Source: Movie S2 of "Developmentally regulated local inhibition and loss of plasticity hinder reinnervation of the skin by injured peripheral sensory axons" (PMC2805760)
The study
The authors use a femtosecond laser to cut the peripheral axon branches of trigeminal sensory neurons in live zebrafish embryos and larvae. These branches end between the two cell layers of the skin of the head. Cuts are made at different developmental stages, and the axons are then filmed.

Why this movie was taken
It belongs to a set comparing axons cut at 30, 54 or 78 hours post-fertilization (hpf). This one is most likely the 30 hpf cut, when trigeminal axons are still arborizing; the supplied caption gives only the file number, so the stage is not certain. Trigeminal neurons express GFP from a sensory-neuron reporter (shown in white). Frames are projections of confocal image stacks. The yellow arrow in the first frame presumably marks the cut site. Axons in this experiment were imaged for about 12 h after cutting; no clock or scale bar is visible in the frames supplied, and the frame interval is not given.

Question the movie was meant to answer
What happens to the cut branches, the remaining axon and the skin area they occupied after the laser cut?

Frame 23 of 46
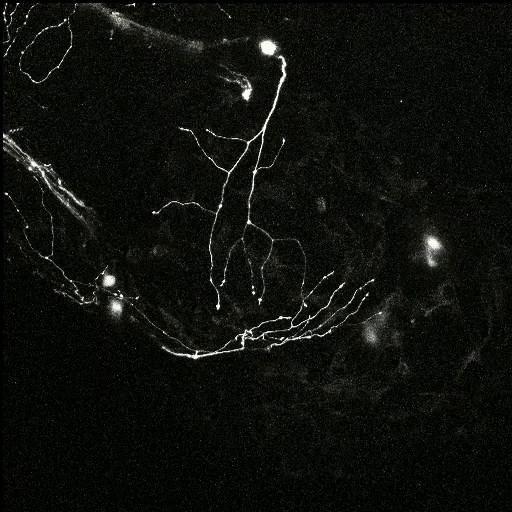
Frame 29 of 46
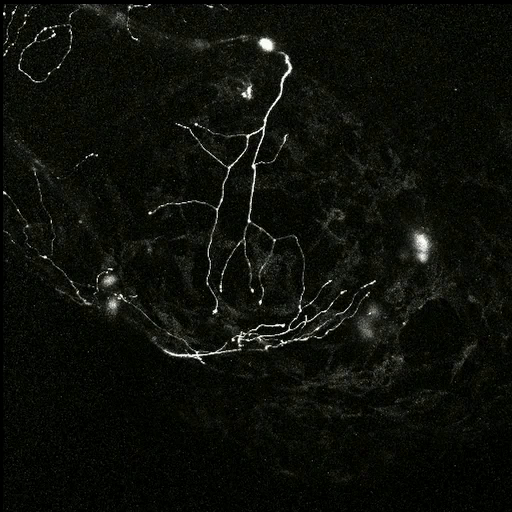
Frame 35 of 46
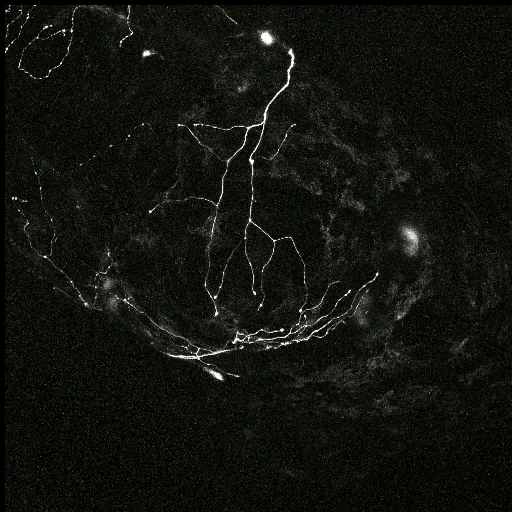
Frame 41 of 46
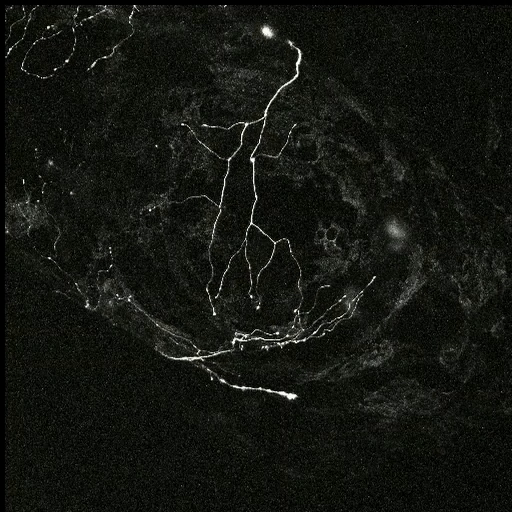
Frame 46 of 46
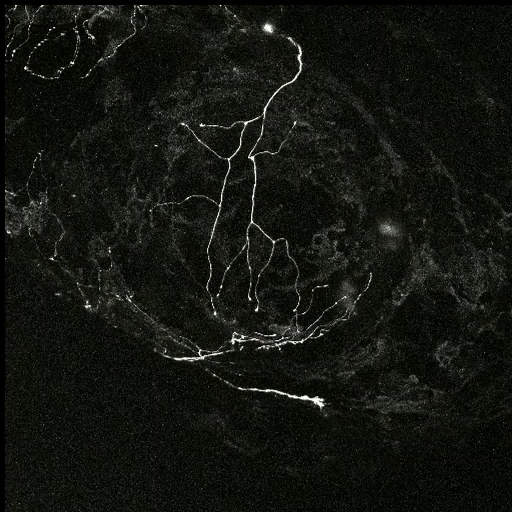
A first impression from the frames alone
The rival branches may be physically attached at the border, not only stalled there. In the frames, the long spared branch ends at a neighbour branch that runs fairly smoothly obliquely up to its tip around frames 16 to 31. By frames 39 to 46 that neighbour branch has a steep segment up to the contact, a bright node there, then a sharp turn and a curved distal part. The kink forms where the two cells meet, and the meeting point persists although the surrounding arbor deforms. Inference: the contact may be adhesive and load-bearing, so the parent branch could tether the neighbour while tissue moves. Earlier work on trigeminal arbors stressed mutual repulsion, and a lasting tethered contact is not what simple repulsion predicts. Overlap in projection or local skin folding could also bend the branch.

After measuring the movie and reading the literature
Kinked skin nerve branch: tether not supported
In one filmed fish, a nerve branch bends sharply where a rival branch meets it, but the bend starts earlier than claimed, the rival's tip later shows a small gap from it, and similar bends form where no labelled axon touches, so the film does not support a physical tether, although it cannot exclude one.

This concerns one meeting between two neurons in one movie. The tests that would decide attachment (depth, two colours, recoil after cutting) cannot be run on it. No other movie fills that gap.

The bend is real. Before contact (f7-9) the neighbour's branch already bent here, in the opposite direction. The parent tip arrived at f10. The turn reversed at f18-20, reached 26-35 degrees by f22-32 and 47-56 degrees at f34, f43 and f45. It therefore begins before the claimed f37, although it does sharpen later. As it began, the part beyond the node grew from 24 to 40 px. Part of the late steep segment is a separate twig.

Several measurements do not favour a tether. The parent's bulb switched from one side of the branch to the other. The straight line between bulb and corner is at background in 10 of 11 frames from f36 to f46, against a bright line at f26. The parent's shaft became wavier, not straighter. The same branch bends by 52-58 degrees further out, and the lowest sister branch by 52 degrees, with no labelled contact.

Other measurements limit my own account. The second sister branch did not bend more (-28 to -31 degrees) and straightened overall. Background near the node moved left by about 8 px in f30-46, but equally on both sides, so the expected compression was not found; most of the bend had formed earlier. A fine process seems to bridge the gap at f42-43 and signal remains at f45. Tip and bend stay together for about 36 frames.

File 02 is mixed. Its shaft bent mostly 13-30 degrees at f27-38, after a brief touch at f24-26 had released, and 18-48 degrees after lasting contact from about f39; the middle values are similar, about 24 degrees in both periods. Thus lasting contact did not clearly sharpen it. But the largest single values (41, 48) come after contact, 36 degrees comes during the early touch, and the bend appeared around that touch, so it is not a clean contact-free control. A lower bend, without contact, grew to 48 degrees.

I think local skin movement and tip growth are the likelier cause, but this is inference. The paper shows this neuron in Fig. 2A-C and describes repulsion and competition, not this contact; Figs 1, 3 and 4 do not address it. Adhesive axon vertices are known elsewhere. The tether is not supported, and not excluded.

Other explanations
1. Load-bearing tether, about 10%. For: tip and vertex remain close for about 36 frames; possible fine process at f42-43; signal at f45. Against: side switch, gap in 10 of 11 late frames, wavy parent shaft, bends elsewhere. A wavy projection does not prove lack of force.
2. Growth or repulsion alone, without skin motion, about 20%. For: distal part grows as the turn appears, and the second sister branch does not bend more. Against: between f32 and f45 the distal bend rises from 23 to 53 degrees while distal length stays at 46-51 px.
3. Projection overlap as the whole cause, about 5%; as a part it is seen, since a second twig supplies some of the late steep segment. Fig. 1B shows a mostly flat arbor.
4. Both axons held by the same skin cell or groove, about 10%: would keep them together without axon-axon adhesion; cannot be tested. Unlabelled axons could also touch the 'contact-free' bends.

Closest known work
Nearest opened: PMC5478281 (Smit et al. 2017; passages). Cultured olfactory axons adhere shaft to shaft, with angles set by tension and adhesion; the authors argue that the Xenopus skin sensory plexus fits this. Same: lasting axon-axon vertices, also in skin sensory neurites. Differs: zippering of shafts, not a tip on a rival's branch in live zebrafish skin.
PMC2805760 (opened): same neuron; repulsion and competition, no contact analysis.
PMC2959082 (passages): tiling review, repulsion and de-adhesion models.
PMC3121664 (passages): central Rohon-Beard axons fasciculate; central and peripheral axons differ in contact behaviour.
PMC2726581 (passages): imaging method.
Sagasti et al. 2005 was not available in the search and not read.
Left as new: nothing shown; only one lasting tip-branch meeting of unknown nature.

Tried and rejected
First traces failed at f28 and f40 and followed the neighbouring twig at f36-38; retraced with waypoints. The lowest-sister f45 trace is too short and was not used. Sister angles first measured with 8 px arms were repeated with the 10 px arms used at the node. A simple compression account was tested with background texture and not supported. File 02 as proof that bends precede contact was dropped: an earlier touch coincides with the bend's appearance. Pixel size was not supplied.

